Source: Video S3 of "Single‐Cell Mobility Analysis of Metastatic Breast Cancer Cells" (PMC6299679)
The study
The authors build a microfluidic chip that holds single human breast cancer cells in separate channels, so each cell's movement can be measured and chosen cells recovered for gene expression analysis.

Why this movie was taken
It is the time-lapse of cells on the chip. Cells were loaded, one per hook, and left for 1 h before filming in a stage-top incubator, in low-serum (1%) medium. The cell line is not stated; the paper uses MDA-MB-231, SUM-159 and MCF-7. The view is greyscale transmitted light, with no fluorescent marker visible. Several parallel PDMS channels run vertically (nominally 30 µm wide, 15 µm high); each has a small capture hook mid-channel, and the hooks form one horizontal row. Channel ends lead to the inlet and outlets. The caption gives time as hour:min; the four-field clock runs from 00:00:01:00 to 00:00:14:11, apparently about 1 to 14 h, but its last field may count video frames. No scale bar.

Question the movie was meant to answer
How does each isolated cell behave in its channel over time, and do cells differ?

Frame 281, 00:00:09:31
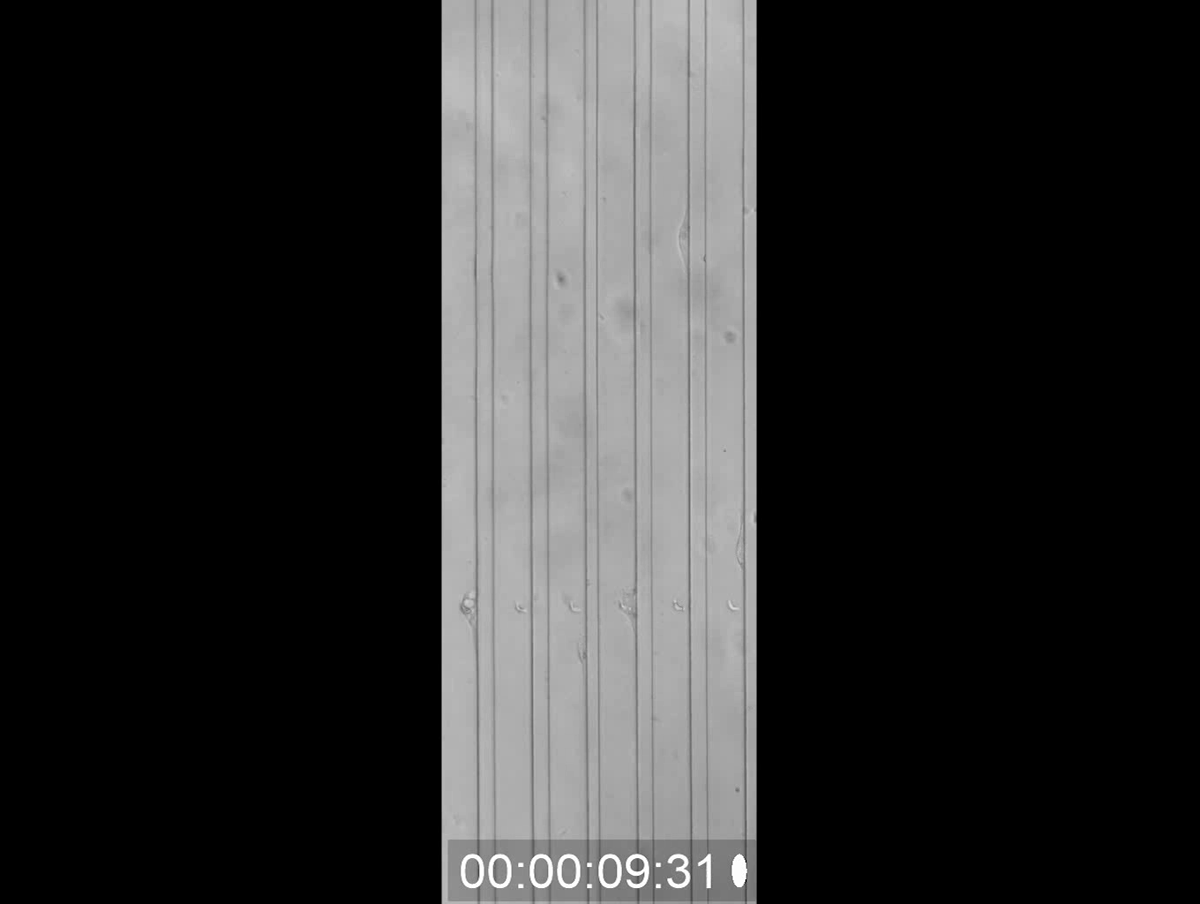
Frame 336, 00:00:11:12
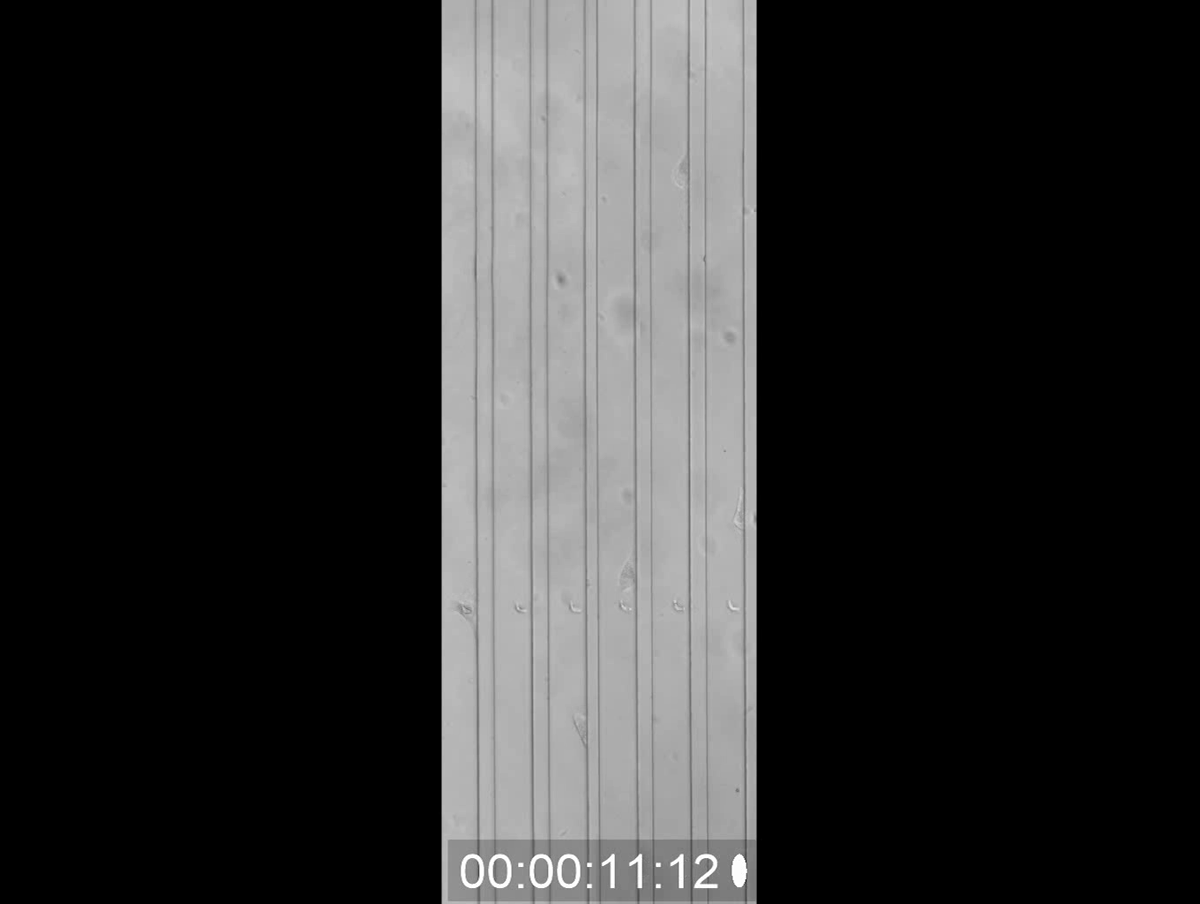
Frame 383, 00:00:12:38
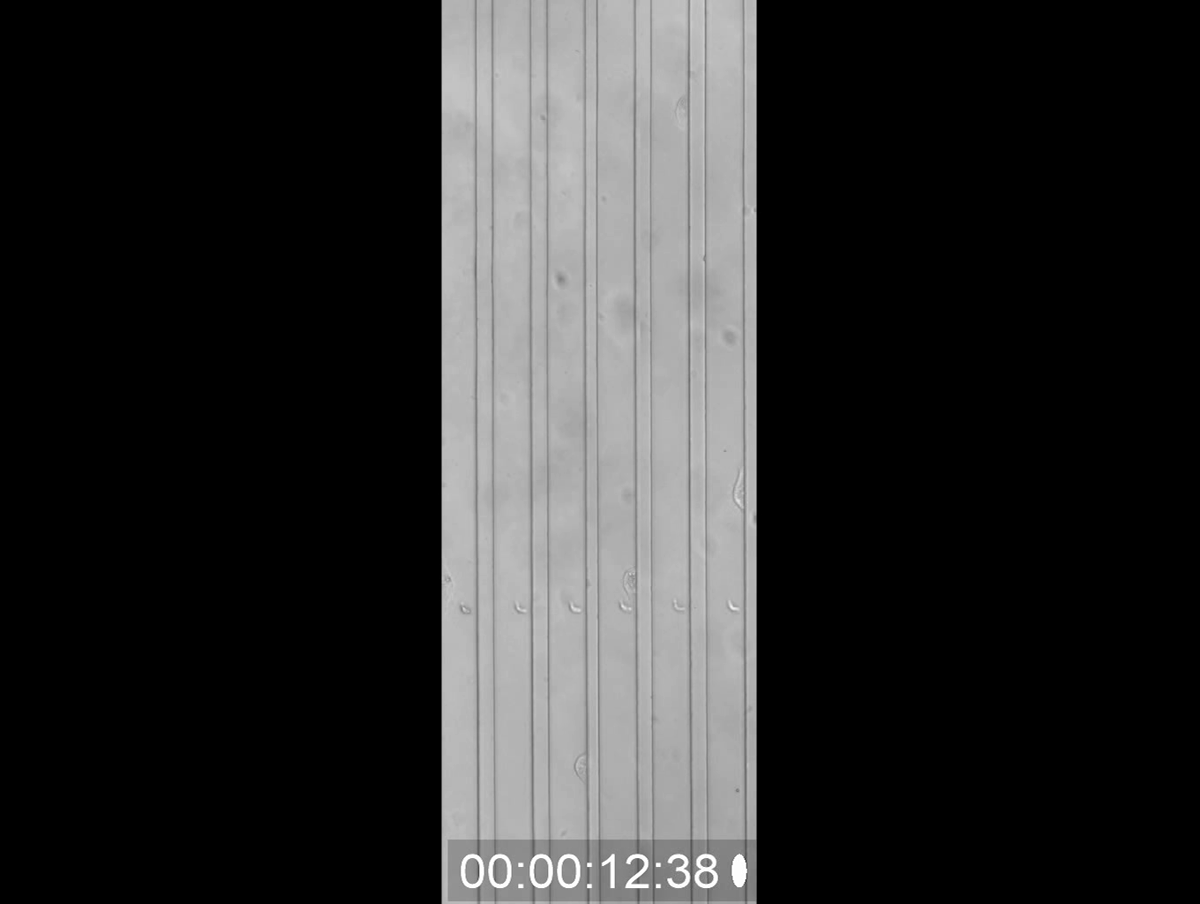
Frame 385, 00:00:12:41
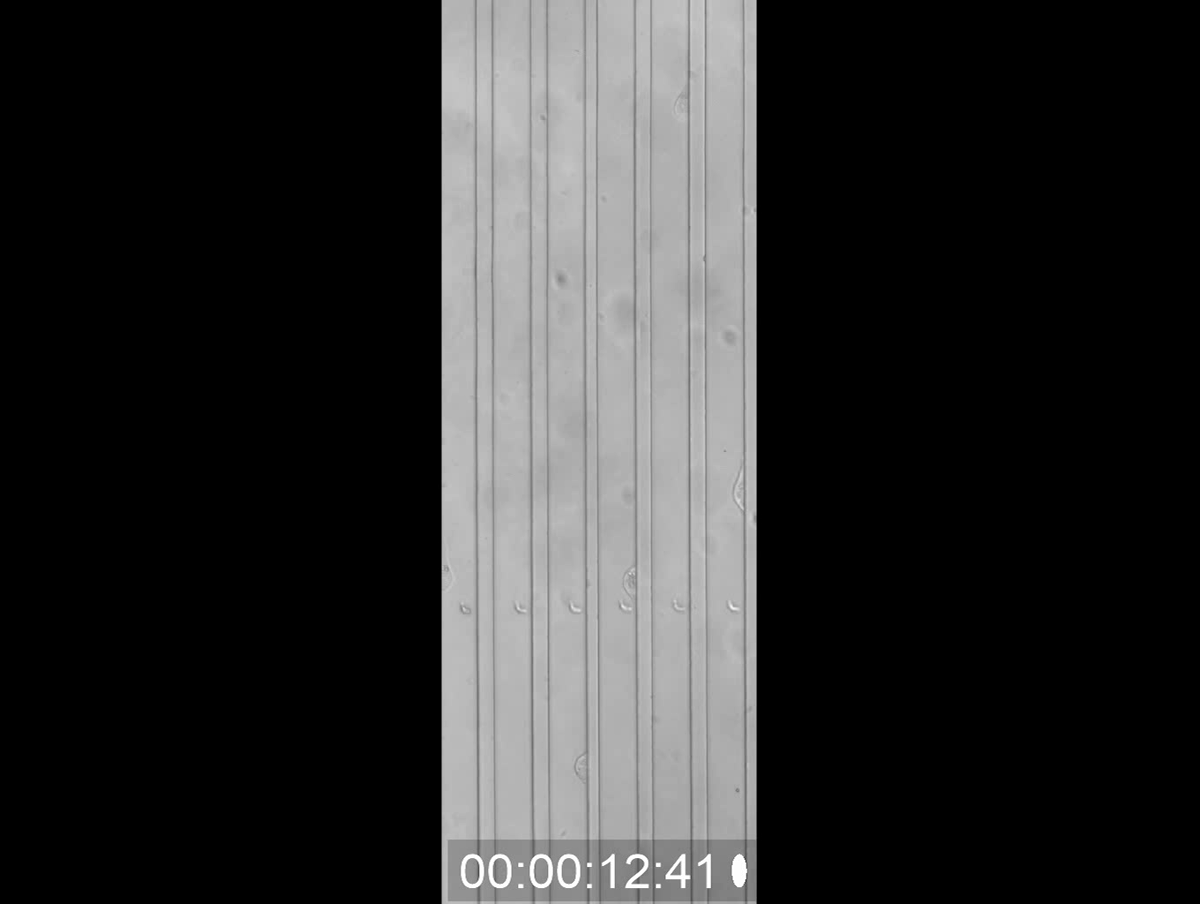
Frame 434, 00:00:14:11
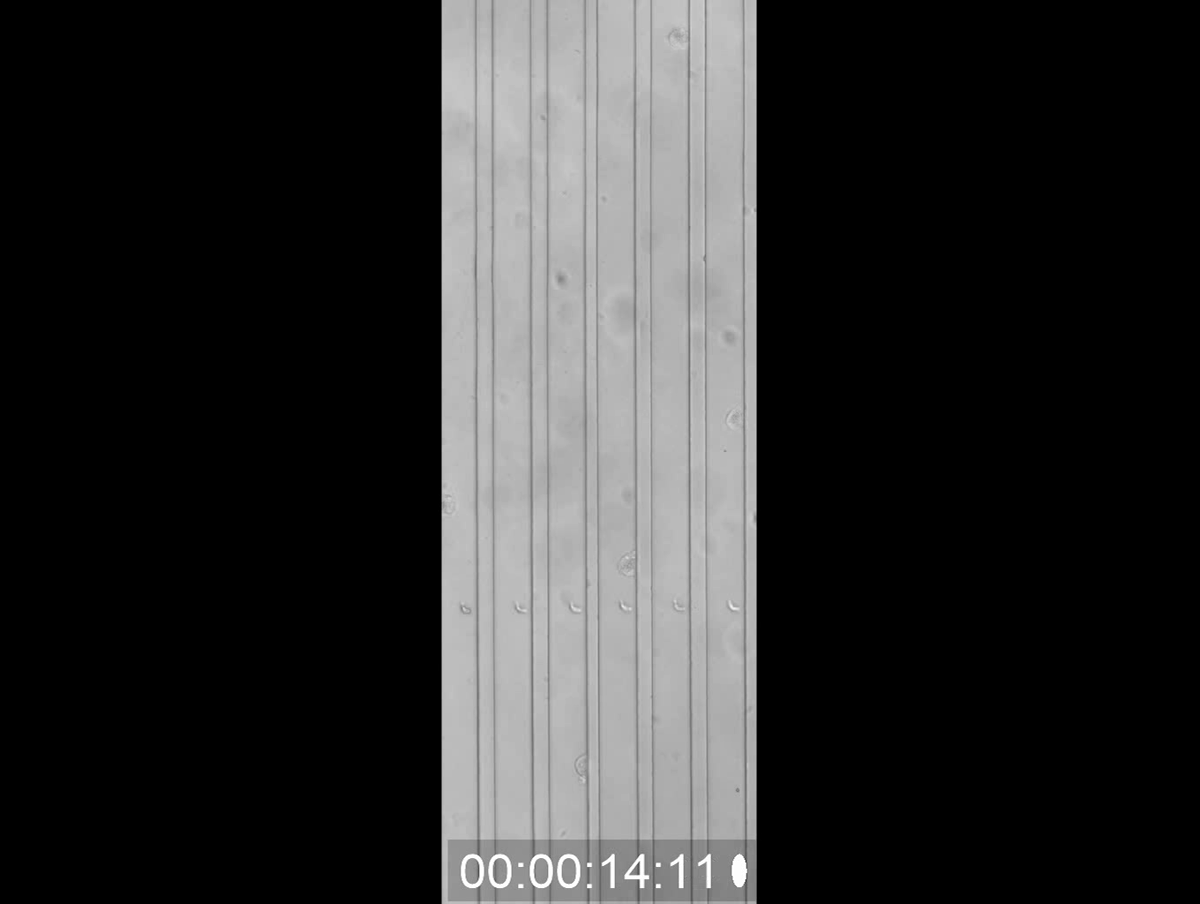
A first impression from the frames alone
Near-synchronous loss of tapers in four separated cells. The four upward cells, stretched or tapered for much of the movie, look compact by 14:11, with the tapers lost mostly between about 13:40 and 14:05. The cells do not touch, so independent migration cycles would coincide only by chance, whereas depleted medium, a temperature or CO2 change, pressure or accumulated light dose would act on all of them. The hooks keep a similar appearance, so focus alone is a weak explanation. The first and last cells still advance in this window, so rounding does not stop migration at once.

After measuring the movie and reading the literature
Four isolated cells end short; synchrony unproven
Four of four upward-moving cancer cells look compact when the film ends, but one of them had clearly been as short about two hours earlier and stretched out again, and tests for shared timing never reached significance, so a common trigger is not shown.

First, what could not be shown. A common cause needs a temperature, gas, light or viability record, a second migration movie and later frames; none exists here. The test I could run, whether the final shortening is more aligned than chance, did not reach significance in any of 17 versions. It is sensitive to how the cell edge is defined: lenient edges give p of 0.06 to 0.16 with the drop in the reported window, strict edges 0.47 to 0.95.

What is seen: five breast cancer cells creep along the walls of separate channels, in a sequence the supplement labels MDA-MB-231. The four upward cells look compact in the last frames. At the first threshold all four shorten between frames 409-414 and 433-435, for example from 76 to 40 pixels in the first cell. At the other three thresholds 3, 3 and 2 of 4 shorten by at least 15%. Only the fourth cell does so at every threshold. The first cell's long arc turning into a ragged body at 421-424 is clear by eye.

Against a single late event, the fourth cell was at least as short at frames 349-360, about two hours earlier, then stretched and shortened again, at all four thresholds. The first cell was also short earlier, but that measurement includes its hook. The fifth lost its long tips near 11:50 by eye, yet lenient edges keep it longer than at the end, so it is not a clean second case. The third, downward cell looks more compact after about 12:12, but its measured length does not change. Over the last 90 frames two of the four upward cells lengthen and two shorten, so I withdraw a shared slow trend for that period.

The video updates in packets, which makes all cells change on the same frames, and hook contrast dips slightly at 424-430. Both can sharpen apparent synchrony; neither explains the clear outline changes.

My best reading, at about even odds, is unsynchronised changes in length with a film that stops at a moment when four are short. Slow culture stress (25%) and a real shared event (20%) remain open. Cause is untested.

The other two movies show capture and retrieval. The text and figures I opened, including the hourly stills and the 18 h images, do not report this; one 18 h field still contains elongated cells. Tapered and rounder cells appear in the paper's own figures, and stress rounding is established in kind. Nothing beyond an unproven coincidence in four cells of one movie is left as new.

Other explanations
1. Gradual chip-wide stress (1% serum, no medium replacement, light); about 25%. For: 4 of 4 end compact, c1 ragged; c4, c5 and c6 are longer by eye in the first half; bright-field and FITC imaging and no medium change are stated. Against: over frames 345-435 only 2 of 4 cells shorten and 2 lengthen; c1, c5 and c6 still advance after frame 397; Fig. S3 shows some elongated cells after 18 h in another field. Untested directly.
2. An acute shared event near 13:40-14:05; about 20%, raised after the threshold check. For: lenient p values 0.06-0.16 with the drop in this window, 4 of 4 shortening at one threshold. Against: stricter thresholds p 0.47-0.95; only 2-3 of 4 cells pass at the other thresholds; c6 changes from frame 403; no stage jump.
3. Optical or encoding artefact for the whole change; about 5%. For: packeted updates, slight hook-contrast dip at 424-430, threshold dependence. Against: c1 and c6 outlines differ clearly by eye while walls and hooks stay nearly constant. Encoding can sharpen apparent timing.
Mitotic rounding of a single cell is not excluded; no division is seen.

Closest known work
Nearest opened for the shape states: the source paper PMC6299679 itself; Figs 1d, S11c and S17 show tapered and rounder cells, without a time course.
PMC12738901 (opened, passages): cell rounding under light, stress versus mitosis, and the warning that temperature or media can look alike. Differs: controlled light doses, populations.
PMC12675006 (opened, passages): MDA-MB-231 shape depends on channel width, about 25 um for the wide channel. No late shared rounding in the passages read.
PMC12078623 (opened, passages): confined migration with serum deprivation as a confounder; no live shape.
PMC11327030, PMC6853323, PMC9016622: search abstracts only; elongated, rounded or blebbing MDA-MB-231.
Searches for cyclic shape change on narrow lanes found no close open paper. Left as new: only an unproven coincidence in four cells of one movie.

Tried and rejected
Temporal-median subtraction and position-excluded references failed on wall and block artefacts. The c3 length in a check ran along the wall after frame 342; the repeat in a check stayed on the cell but showed no shortening, so c3's compaction is by eye only. The a check onset line is not used for c3 or c4. My earlier statement that two cells had already been equally short is narrowed to one clean case (c4) and one with the hook included (c1); a shared slow compaction over the last 90 frames is withdrawn, since 2 of 4 cells lengthen. A pure focus or stage explanation is disfavoured by hook and wall measures.

